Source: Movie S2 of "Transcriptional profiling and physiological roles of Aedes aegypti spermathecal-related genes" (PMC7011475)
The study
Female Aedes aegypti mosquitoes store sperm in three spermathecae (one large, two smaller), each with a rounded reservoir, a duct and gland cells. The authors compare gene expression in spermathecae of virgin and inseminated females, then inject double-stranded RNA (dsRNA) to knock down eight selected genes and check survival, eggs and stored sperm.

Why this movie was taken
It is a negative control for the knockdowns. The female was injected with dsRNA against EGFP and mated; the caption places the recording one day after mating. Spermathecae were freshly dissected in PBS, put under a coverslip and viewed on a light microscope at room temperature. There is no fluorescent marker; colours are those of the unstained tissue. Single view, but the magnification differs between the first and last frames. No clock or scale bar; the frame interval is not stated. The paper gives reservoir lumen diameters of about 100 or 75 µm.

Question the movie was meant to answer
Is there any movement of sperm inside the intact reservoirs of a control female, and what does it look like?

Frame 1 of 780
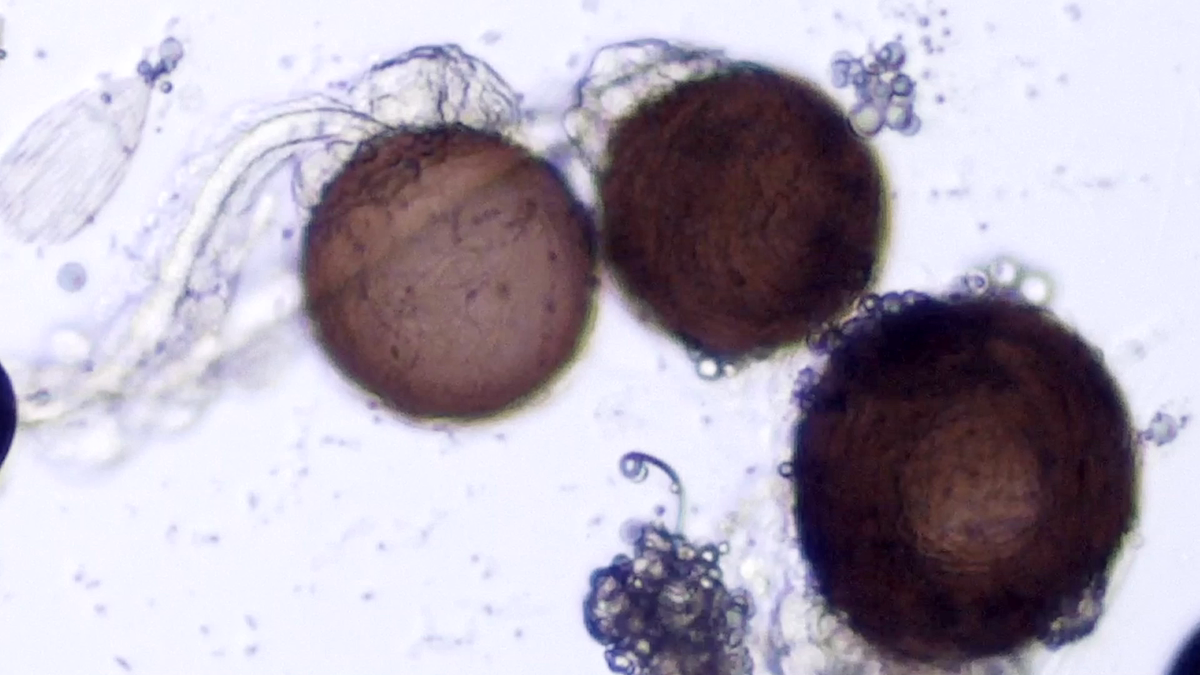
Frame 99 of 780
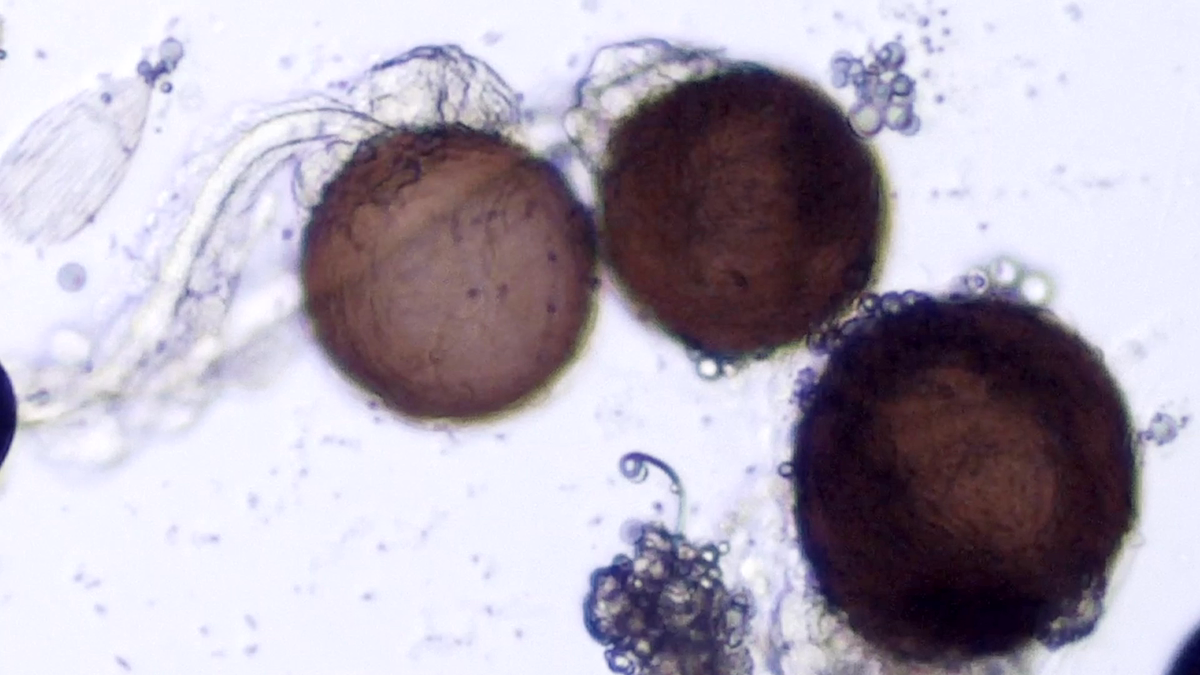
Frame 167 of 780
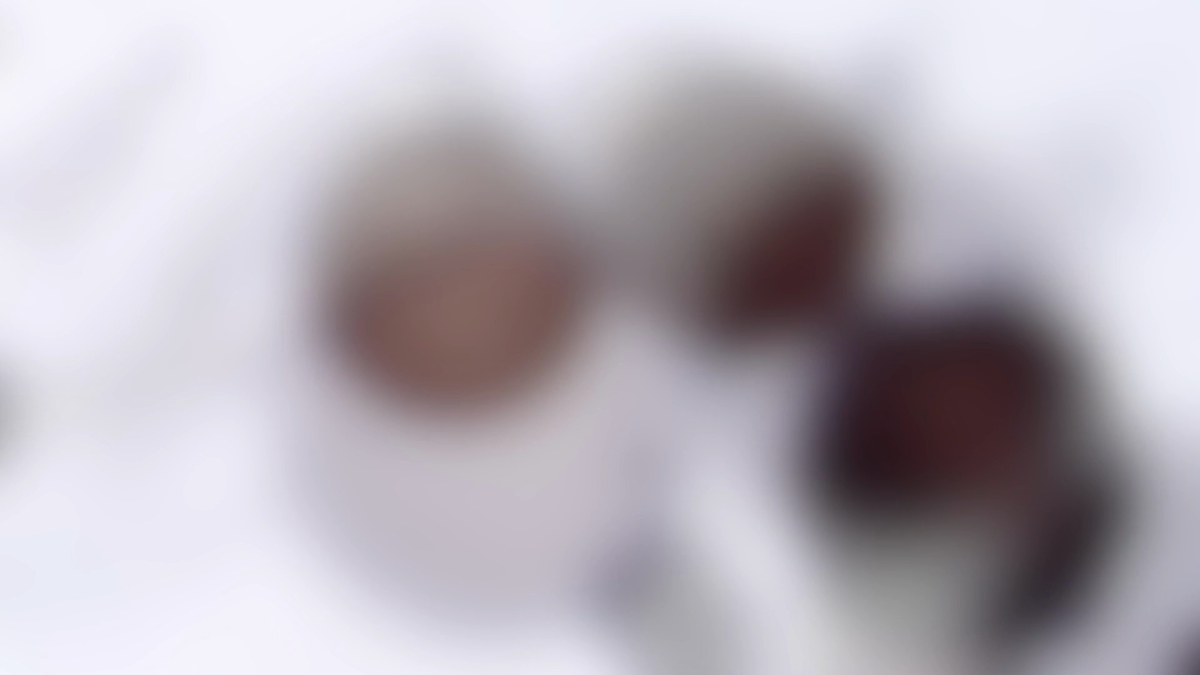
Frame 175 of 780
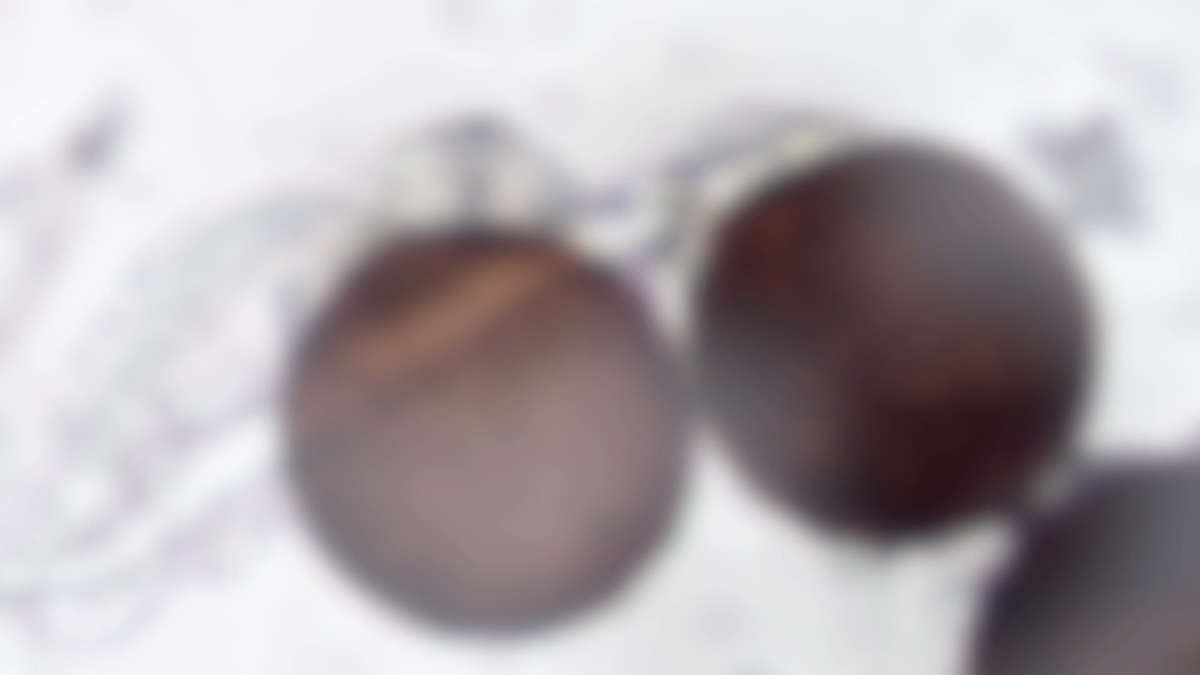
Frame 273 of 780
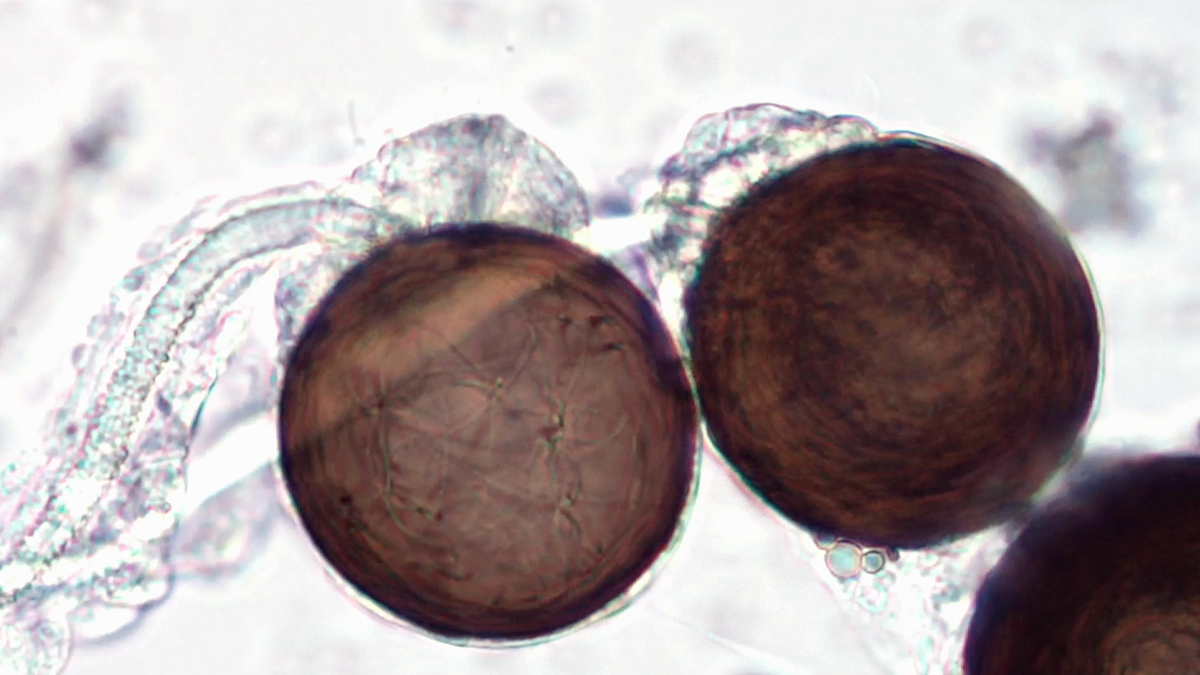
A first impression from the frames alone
The crowded mass repeatedly flattens and loses its common flow, but always recovers the same turning sense. Seen: rings give way to near-parallel arcs or bands several times (about 45-112, 201-223, 397-423, 667-733). Each time rings re-form, flow is again clockwise as viewed, and no counter-clockwise whorl was recorded in any shot. Inference: a coil tumbling freely in a sphere should sometimes present its other end and appear to turn counter-clockwise. Constant handedness suggests the axis only wobbles within one hemisphere, perhaps biased by the duct or gland end, or that the mass re-forms around surviving flow. When the coil is side-on, front and back layers should stream oppositely and cancel in projection, so lost direction need not mean stopped sperm. The flattened phase near 667-690 kept clockwise flow, so the phases differ in degree. Only a few cycles in one organ were seen.

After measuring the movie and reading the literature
Stored mosquito sperm swirl is unsteady, partly reverses
In one storage sac of one control mosquito, the packed sperm mostly swirl clockwise but lose that swirl at least four times, and in two of those four part of the visible mass moves counter-clockwise before clockwise flow returns.

What cannot be tested comes first. The film has one focal plane, so near and far walls of the reservoir are not separable, and no other movie has a moving, intact reservoir (0 of 3 opened). Everything below is one organ of one control female, seen in projection.

The first reader saw the crowded small reservoir repeatedly lose its ring pattern and always regain clockwise flow, with no counter-clockwise whorl, and inferred an axis wobbling within one hemisphere.

I measured flow by ensemble cross-correlation; a synthetic rotation was recovered with the right sign.

The first half holds. Clockwise rotation is significant in 72 of 99 overlapping windows, is lost around frames 45-111, 221-245, 383-425 and 721-729, and returns after all four. The flattened phase near 665-693 stayed clockwise. Sperm keep moving in flattened phases, at speeds close to those in the whorl.

The second half fails, narrowly. Nine windows are counter-clockwise, eight of them in shot 2 and none of 34 in shot 3. The better episode, 221-239, holds across three filters and a separate correlation test (z -4.0 to -6.0). The second, 395-425, is strong only around 401 (z -3.9); 407 and 413 are not significant, 423 is weak, and lag-2 support is thin. The motion is regional: at 401 the centre runs counter-clockwise and the rim does not. So counter-clockwise motion accompanies two of four losses, but no full, coherent counter-clockwise whorl was found. By 437 clockwise flow fills the disc.

Neighbouring reservoirs differ: the lightly filled one is clockwise in 11 of 11 windows, the visible part of the large one counter-clockwise in 5 of 5. The clockwise preference is therefore not common to all three organs as viewed. Bias by duct or gland was not measured.

My reading, as inference, is an unsteady swirl of aligned sperm that tilts, breaks into mixed flow and re-forms. The serious rival is a tilted swirl seen through two walls; no double correlation peak appeared, but that does not exclude it. The cause is untested.

The paper reports circular arrangement and 'typical motility' only, and its histology shows fixed coils. Related behaviour is known: semen in rings rotates either way with oscillations, and bacterial vortices reverse in wells. What is left as new is the setting, an intact insect sperm store.

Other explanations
1. Reader's: axis wobbles within one hemisphere, biased by duct or gland end, sense never reverses. For: 72 of 99 windows CW; 665-693 stays CW; 0 of 34 CCW windows in shot 3. Against: CCW at 221-239 and at 395-401, fitted tilt above 90 deg, CCW neighbour. Duct position not measured. About 0.1 as stated.

2. Projection: one tilted CW swirl, near and far walls streaming oppositely, the wall in focus setting the apparent sense. For: mixed directions at 221 and 389; centre stream switches between 49 and 69; rim not CCW while the centre is at 401. Against: one broad correlation peak, not two, which does not exclude unresolved layers. About 0.3. This would keep a weaker form of the reader's idea alive.

3. Tracking artefact. For: shuffles reach 0.83 with few vectors; lag-2 support thin; 407-423 weak. Against: three filters agree at 227-237, z to -6.0, and the lightly filled reservoir reads steadily. About 0.1.

4. Travelling tail waves rather than transported sperm: not separable in the dense mass.

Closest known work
Nearest: PMC5095218 (opened, passages): concentrated semen in a ring rotates CW or CCW unpredictably and shows rotation oscillations; it discusses spontaneous reversal of collective rotation. Same: dense sperm, collective rotation, non-steady. Differs: artificial ring, semen on a chip, not a living storage organ.

PMC11929451 (opened, passages): bacteria in cylindrical wells, persistent vortex giving way to periodic reversals as radius grows. Same: confined self-propelled swirl changing sense. Differs: bacteria, flat wells; here no periodicity is shown and one sense dominates.

PMC5121334 (not opened; abstract): active nematic shell on a sphere with oscillating defects. Differs: microtubules and motors.

PMC6898104 (opened, passages): Ae. aegypti sperm motility measured after cracking the spermathecae; no in-organ flow in the passages read.

PMC7011475 (source, opened): circular arrangement and motility only.

Left as new: the setting, an intact insect spermatheca, and measured loss, recovery and regional CCW motion there. Openly licensed literature only.

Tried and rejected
Small-window velocimetry was too noisy in shot 3; larger windows used. A first all-reservoir run gave no output and was rerun in parts. Counter-streaming layers sought as a double correlation peak: none resolved, so cancellation by front and back layers is neither shown nor excluded. CCW at 721 did not hold at other settings and is not claimed. The poor rigid-sphere fit was considered as evidence for break-up and downgraded, since many CW windows fit poorly too. Periodicity is not claimed: dissolves between shots and no clock.

